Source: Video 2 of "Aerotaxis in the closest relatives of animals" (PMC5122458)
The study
The authors put swimming colonies of the choanoflagellate Salpingoeca rosetta in a microfluidic chamber with a gas channel along each of two opposite sides, change the gas flowing in each channel, and track the colonies to ask whether and how they respond to oxygen.

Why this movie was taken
It is an excerpt (45–55 min on the printed clock) of a roughly 3.5 h experiment in which the gases are switched repeatedly. Here the supply changes from nitrogen in both channels to air (20% oxygen) in both. Top panel: bright-field view of the observation chamber from above; colonies are small dark objects. The oxygen gradient lies along the vertical axis of this view. The colour overlay is not a stain or a measurement: it is the oxygen level from a computer simulation (blue low, through pale and yellow, to red high). Bottom panel: the same simulation in a cross-section of the device; its horizontal axis probably runs from one gas channel to the other. Frames are about 1.8 s apart. No scale bar.

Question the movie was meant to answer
Does the distribution of colonies in the chamber change when the gas supply is changed, and if so how?

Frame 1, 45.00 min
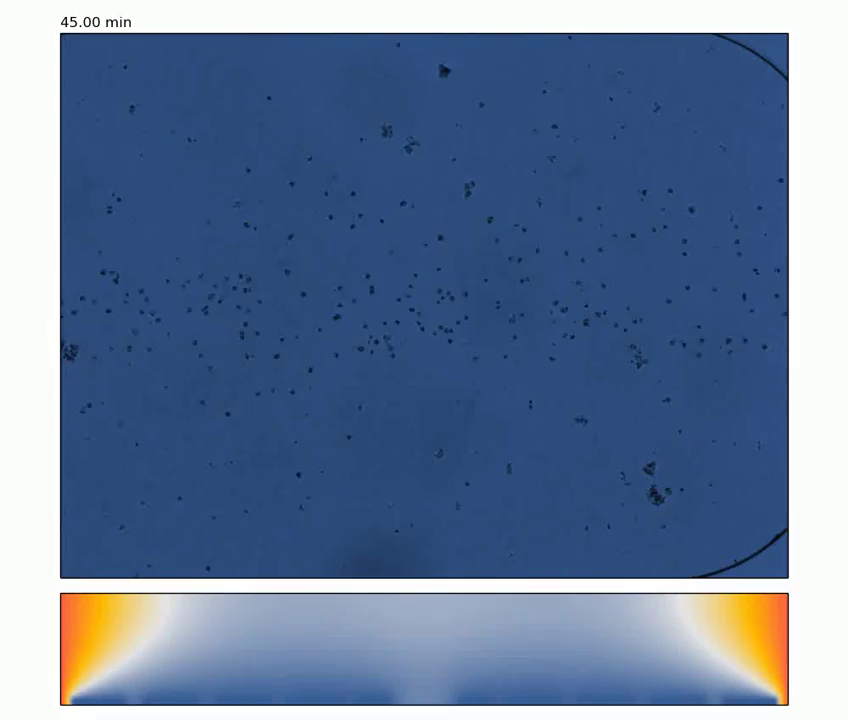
The swimmers are Salpingoeca rosetta colonies, small groups of sister cells held together by shared matrix and bridges. Each cell points its flagellum outward, ringed by a microvillar collar that traps bacteria. In other work the flagella beat without coordination, so a colony is pushed by the uneven sum of its cells' strokes and spins along a noisy helical path [PMC7616083]. Respiration gives these cells a reason to seek oxygen, but a colony has no fixed front to aim with. The experiment asks whether colonies nevertheless redistribute when nitrogen in the two flanking channels is replaced by air.

For now the colonies are in low oxygen, as the simulation predicts throughout the chamber. They are not spread evenly: about four in five lie in a loose band along the middle third, between the two gas channels, with few toward either side. The modelled cross-section offers a possible reason, since a faint column of residual oxygen persists between the channels while nitrogen strips oxygen near them. The overlay on the colonies shows no such peak, only the lowest level everywhere, so any maximum there is too weak for it to display. The colonies have probably gathered at this weak maximum, though one frame cannot show movement, and an effect of flow or loading remains possible. A few larger clumps outside the band may be aggregated or stuck colonies.

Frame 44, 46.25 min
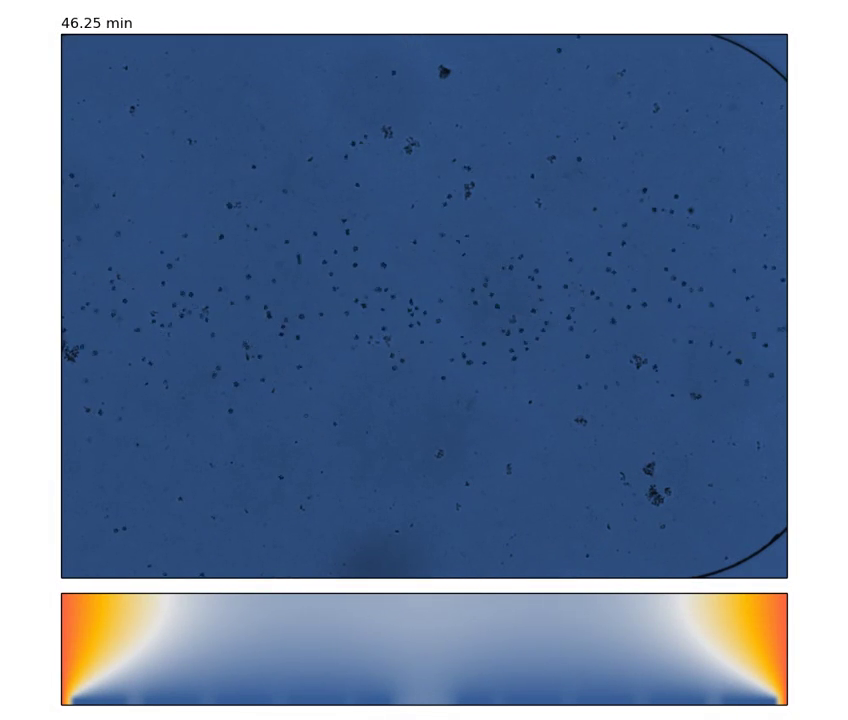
The colonies are swimming actively, yet the population holds its place, so the midline band is a steady state maintained by moving colonies. Individual colonies rearrange all along the band, but about four in five still occupy the middle third and the band is no wider than at the start. Colonies that stray to its flanks tend to come back: on both sides they drift toward the midline at roughly a fifth of their swimming pace. The simulated oxygen has not visibly changed either, so there is not yet a new gradient for them to respond to.

That return from both sides is hard to explain by a flow, which would carry swimmers one way, and the swimmers show no net shift along or across the chamber. The larger clumps stay exactly where they were, so they are probably stuck. Unbiased wandering should gradually spread a band like this, so the colonies probably bias their turning to climb the weak central oxygen maximum, with noisy steering setting the band's width. Just over a minute is too short to exclude a slowly dispersing leftover from earlier conditions.

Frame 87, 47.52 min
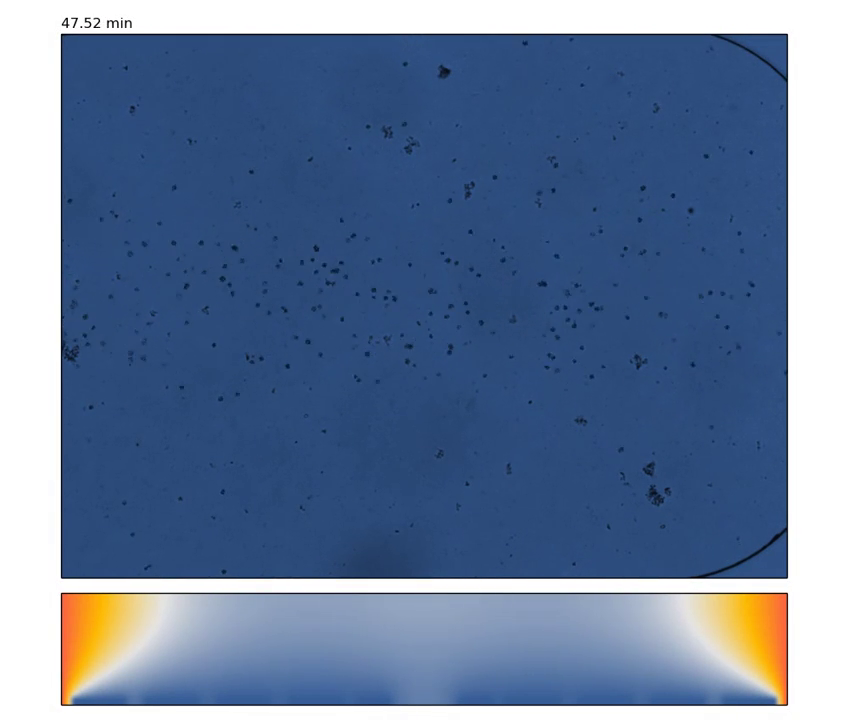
The colonies are still holding the midline band while constantly exchanging places within it, and the simulated oxygen has not visibly changed, so there is still no response to air to interpret. Tight local groups and short rows of colonies appear within the band and are gone a few tens of seconds later. These are probably chance encounters between swimmers, unlike the large clumps, which have not moved at all. The band is therefore not an aggregate held together by colonies sticking to one another.

Its width and position have now lasted about two and a half minutes despite this rapid reshuffling, which makes a slowly dispersing leftover less likely and favours active retention. Probably colonies that stray toward the oxygen-poor sides tend to steer back, while noise in their steering keeps the band loose and leaves a few outliers. Attraction to some other cue concentrated at the midline cannot be excluded until the oxygen pattern changes.

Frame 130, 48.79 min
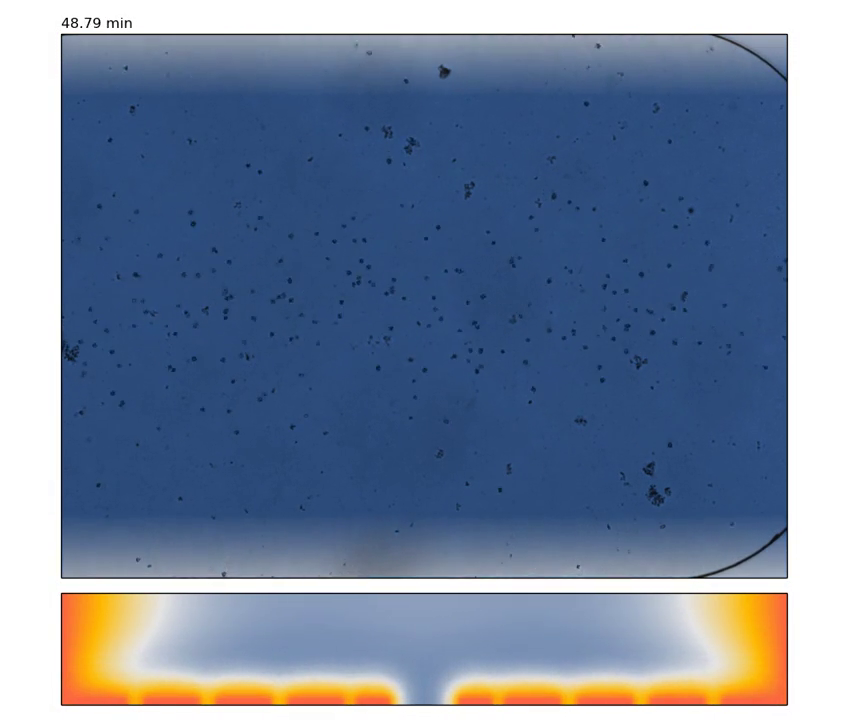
Oxygen has begun to return, but only to the margins of the chamber, so most colonies have not yet met the new gradient. In the simulation air replaces nitrogen in both channels at about 48.1 min. Roughly half a minute later oxygen appears along the two sides nearest the channels and creeps inward, as expected for gas diffusing through the wall material and then through water.

The colonies still favour the middle, and the oxygenated margins hold no more of them than before. The band does look looser, with more colonies lying between it and the sides, although this only slightly exceeds its earlier fluctuations. If real, the loosening probably reflects weaker confinement: the outward fall in oxygen that turned strays back is being erased and then reversed at the sides, leaving steering noise to spread them. The overlay may hide very small oxygen changes near the band, so early climbing toward the sides is also possible. The swimmers as a whole do not shift toward either channel, which argues against the gas switch having driven a flow across the chamber.

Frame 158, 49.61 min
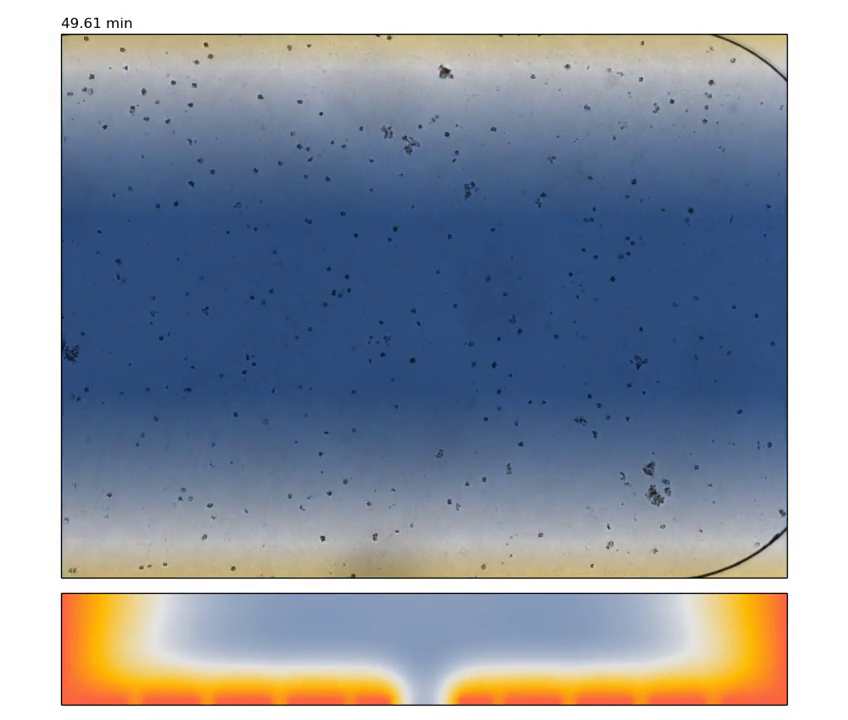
The colonies are leaving the midline and swimming outward toward both oxygenated sides, so the loosening noted earlier was the start of a real redistribution. Within about 50 s the band dissolves: its members first spread through the still oxygen-poor interior, then pass into the simulated oxygen advancing inward. Colonies are now scattered across nearly the whole chamber. Both margins hold several times more than before, one clearly more than the other, and the middle third has fallen from about three quarters of the colonies to two fifths.

Loss of confinement and random swimming could explain only a little of this. At the pace colonies wandered along the band, the population would have widened by about 10–25% in this time, but it widened by nearly 80%. Between midline and sides, colonies in both halves now drift outward at about half their swimming pace, where earlier they drifted inward, so they are swimming up the new gradient. Probably each colony adjusts its turning as oxygen changes along its spinning path. This drift is clear by about 49.0–49.1 min, well inside the visible front, which suggests sensitivity to oxygen changes too small for the overlay to show, although the simulation may lag the real chamber. Colonies move outward in both directions, so one-way flow cannot explain this.

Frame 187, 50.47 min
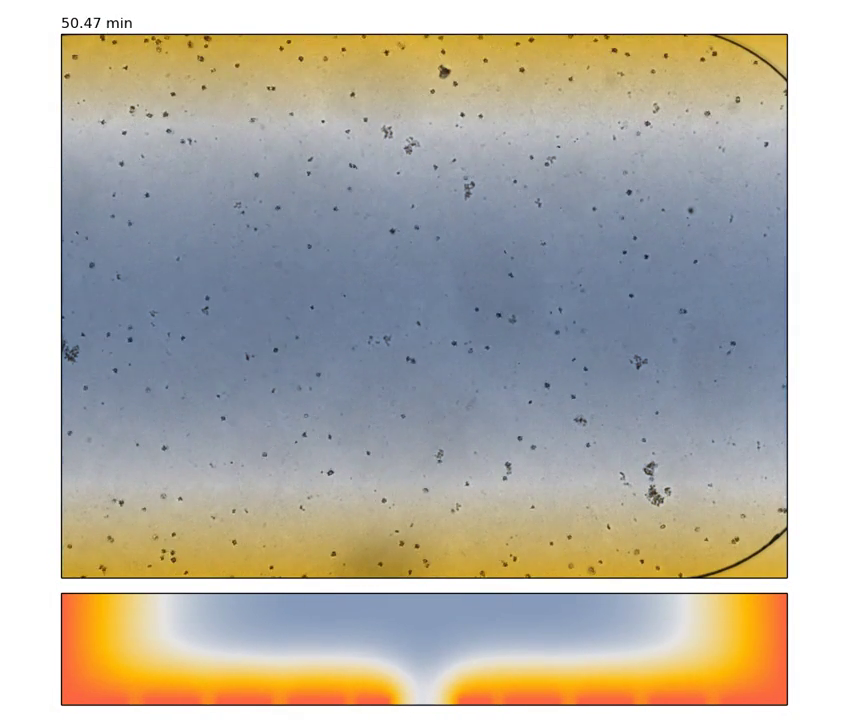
The colonies are now gathering against both oxygenated sides, continuing their climb up the new gradient. Over about 50 s the middle thins further, while colonies arrive near both margins and many end close to the chamber edges, still more on one side than the other. Just over half now lie in the outermost sixths of the view, where fewer than one in ten lay under nitrogen. Random spreading would even out the population, not crowd its edges. Swimmers can linger at walls, but these colonies did not collect there under nitrogen, so wall trapping alone is a poor explanation.

Simulated oxygen at the midline has also risen, beyond the level at which the colonies held their band, yet they keep leaving. They therefore probably respond to the difference in oxygen along their path rather than seeking one fixed level. Nearly half of the moving colonies are still in the interior, many of them heading outward, as expected if steering is noisy and each colony corrects its course only gradually. Other small objects there have not moved since the start and are probably stuck colonies or debris. The unequal margins may reflect chance or a small asymmetry in the real gradient, since the simulated one looks nearly symmetrical.

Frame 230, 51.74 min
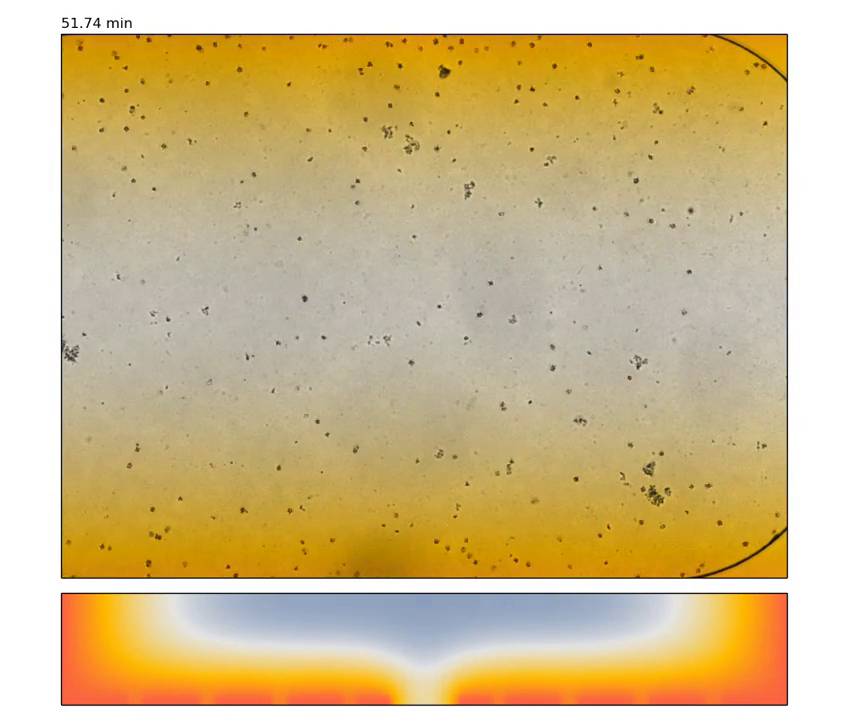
The colonies keep draining from the interior into both margins even though oxygen has now risen throughout the chamber in the simulation, and by the end of this interval that drain is almost spent. The middle third falls from about a quarter of the moving colonies to about a seventh, mostly within the first 45 s, after which the distribution barely changes. The margins stay crowded, especially the side that was already fuller, where many lie close to the edge of the view. Slightly fewer moving colonies are in view than under nitrogen, so at most a small share has swum beyond it or is hidden by crowding.

Simulated oxygen at the midline is now near the level the margins had when the outward movement began, yet the colonies still do not settle there. This strengthens the case for climbing a difference rather than seeking one level. As the background rises, the same difference becomes a smaller fraction of it, so if the cells compare relative levels, their steering bias should probably weaken.

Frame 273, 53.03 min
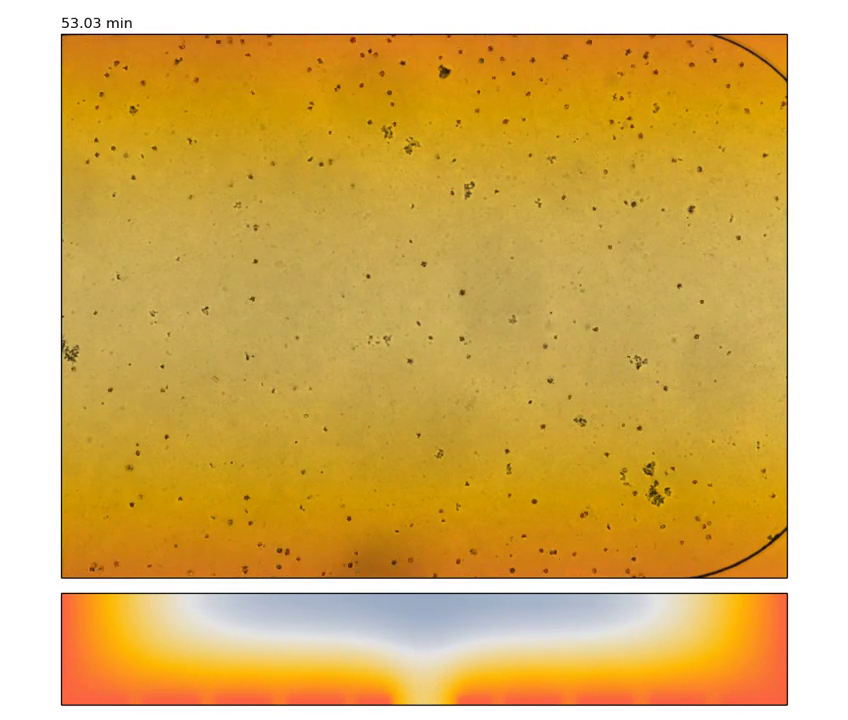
The outward migration has nearly run its course: the colonies now hold two loose populations along the oxygenated margins instead of visibly adding to them. Over this interval swimmers keep changing places within each margin. The interior stays sparse, but a moving minority still crosses it, with no obvious further thinning. The fuller margin remains fuller, although its colonies look a little less pressed against the edge and extend somewhat farther inward, a difference close to their usual fluctuation.

Simulated oxygen keeps rising everywhere, and the midline now exceeds the level the margins had when colonies first swam into them, yet colonies have not returned to it. The margins are still the richer side, so colonies probably retain their position as they did in the midline band, by biased turning balanced against steering noise. Any loosening would fit a bias that weakens as the relative difference shrinks, but it could equally be chance. Exchange with colonies beyond the view could also mask continued net movement.

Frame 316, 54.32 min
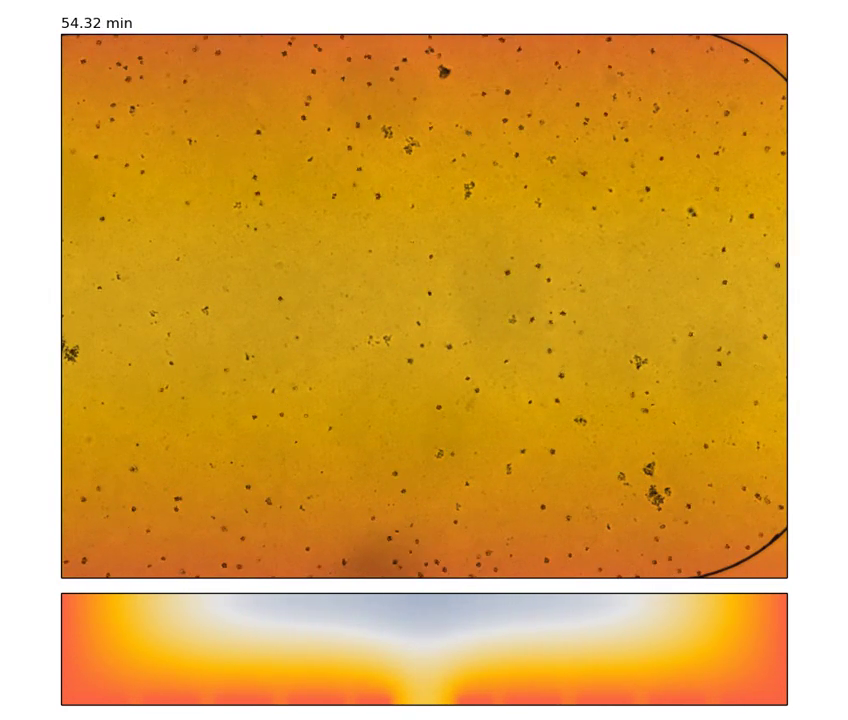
The colonies are still holding two margin populations, but the fuller one has loosened. Mobile colonies cross the interior in both directions and exchange places with those at the sides, with no net outward stream now measurable. On the fuller side, fewer colonies press against the edge and more lie farther inward, a change that builds from about 53.6 min. The sparser side has not loosened, and its outermost zone now holds nearly as many colonies as the other. A few more swimmers pass through the half of the interior nearer the sparser side, but the interior as a whole is hardly fuller.

In the simulation the midline is catching up with the margins, so the gradient is flattening while the background rises. Steering bias should therefore weaken, especially if cells compare relative levels, and noise would spread the colonies. That should loosen both sides about equally, however, so the one-sided change may owe more to chance or to a real asymmetry in the chamber. Swimming remains active, so this is not lost motility. Avoidance of high oxygen is unlikely: colonies are not abandoning the richest zones here, and in another recording of this chamber they pack tightly against a side with at least as much simulated oxygen.

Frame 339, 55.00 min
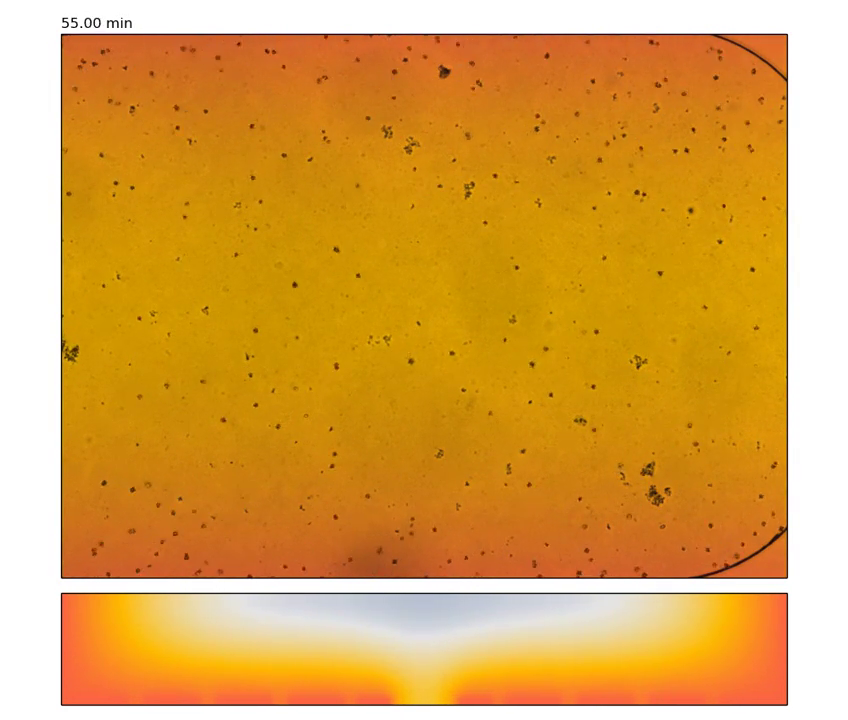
The colonies keep both margin populations to the end of the excerpt. The fuller side stays as loose as it had become, with fewer colonies against its edge than at its peak, while the sparser side holds steady, so the two outermost zones are now nearly equal. Swimmers still cross the interior and trade places with those at the sides, but the interior holds about as many as before. The loosening is therefore lasting but one-sided; a weakening steering bias remains possible but is not shown here, since the simulated gradient is nearly the same on both sides.

Simulated oxygen still falls from the margins to the midline, though less steeply, which probably gives enough bias to hold the colonies against their steering noise.

Overall, the colonies left a midline band for both sides within minutes of the switch to air, moving outward in opposite directions at once and far faster than unbiased wandering would spread them. Flow or stickiness cannot easily explain that; aerotaxis can. How each cell senses oxygen, and how the colony converts that into turning, cannot be seen at this scale.

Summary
Salpingoeca rosetta colonies swim by the outward-pointing flagella of their sister cells, a colony having no fixed front. From 45.00 to about 48 min, with nitrogen in both channels, mobile colonies kept exchanging places yet held a loose midline band, about four in five lying in the middle third; strays on both flanks tended to drift back. The modelled cross-section leaves a faint oxygen column there, though the overlay on the colonies is too coarse to show a peak. Simulated air reached the channels at about 48.1 min and oxygen crept in from both sides. By 48.79 min the band looked slightly looser; from about 49.0 min colonies drifted outward in both directions, and by 49.61 min the band had dissolved. By 50.47 min they were crowding both margins, one more than the other, and the interior thinned further until about 51.2–51.5 min. From 53.03 to 55.00 min two margin populations persisted, with swimmers still crossing between them; the fuller one loosened from about 53.6 min and the two became nearly equal, while simulated oxygen rose everywhere and its gradient flattened. Probably each colony biases its turning toward higher oxygen, and steering noise keeps the populations loose. Flow did not carry the colonies outward, since they moved both ways at once.

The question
Yes: colonies redistribute from one midline band to both oxygenated margins within about three minutes of the switch. The movie answers this clearly: compare 45.00 and 47.52 min (band held) with 50.47 min (margins crowded, middle thinned) and 53.03–55.00 min (margins retained). The share in the middle third falls from about 80% to about 15%, while the number of moving colonies in view drops by less than a tenth, so loss from view cannot explain it. It answers why only partly. Outward drift in both halves, unchanged active swimming and spreading far faster than unbiased wandering favour aerotaxis over flow, stickiness or random spreading. In another recording of the same chamber, where air and nitrogen swap sides, the colonies cross to the newly aerated side, which argues against a fixed preference for walls or for one side. However, oxygen here is simulated and only one switch is shown. At this scale the movie does not show how flagellar beating steers a colony, and another cue changing with the gas is not strictly excluded.

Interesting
1. Colonies held the midline while oxygen was low and its simulated maximum faint. They may sense very small differences in scarce oxygen. The band and the return of strays are certain, the cause moderately so. Test: image an oxygen-sensitive dye, and shift or abolish the residual maximum; the band should follow or disperse.

2. Colonies kept leaving the midline after its oxygen passed the level where they had banded, and did not return once it passed the level the margins had when they entered. This argues against one preferred level and would suit a response to differences, perhaps relative ones, as shown in the bacterium Bacillus subtilis [PMC5516866]. Fairly confident of the first, unsure of the second. The late loosening of one margin but not the other does not settle it. Test: impose equal gradients on different background levels and measure drift.

3. Colonies well inside the visible oxygen front were already drifting outward by about 49.1 min. They may detect changes too small to display, but the simulation may lag. The early drift is fairly certain, its cause not. Test: track single colonies alongside measured oxygen, and use high-speed imaging to compare turning and flagellar beating before and after the change.

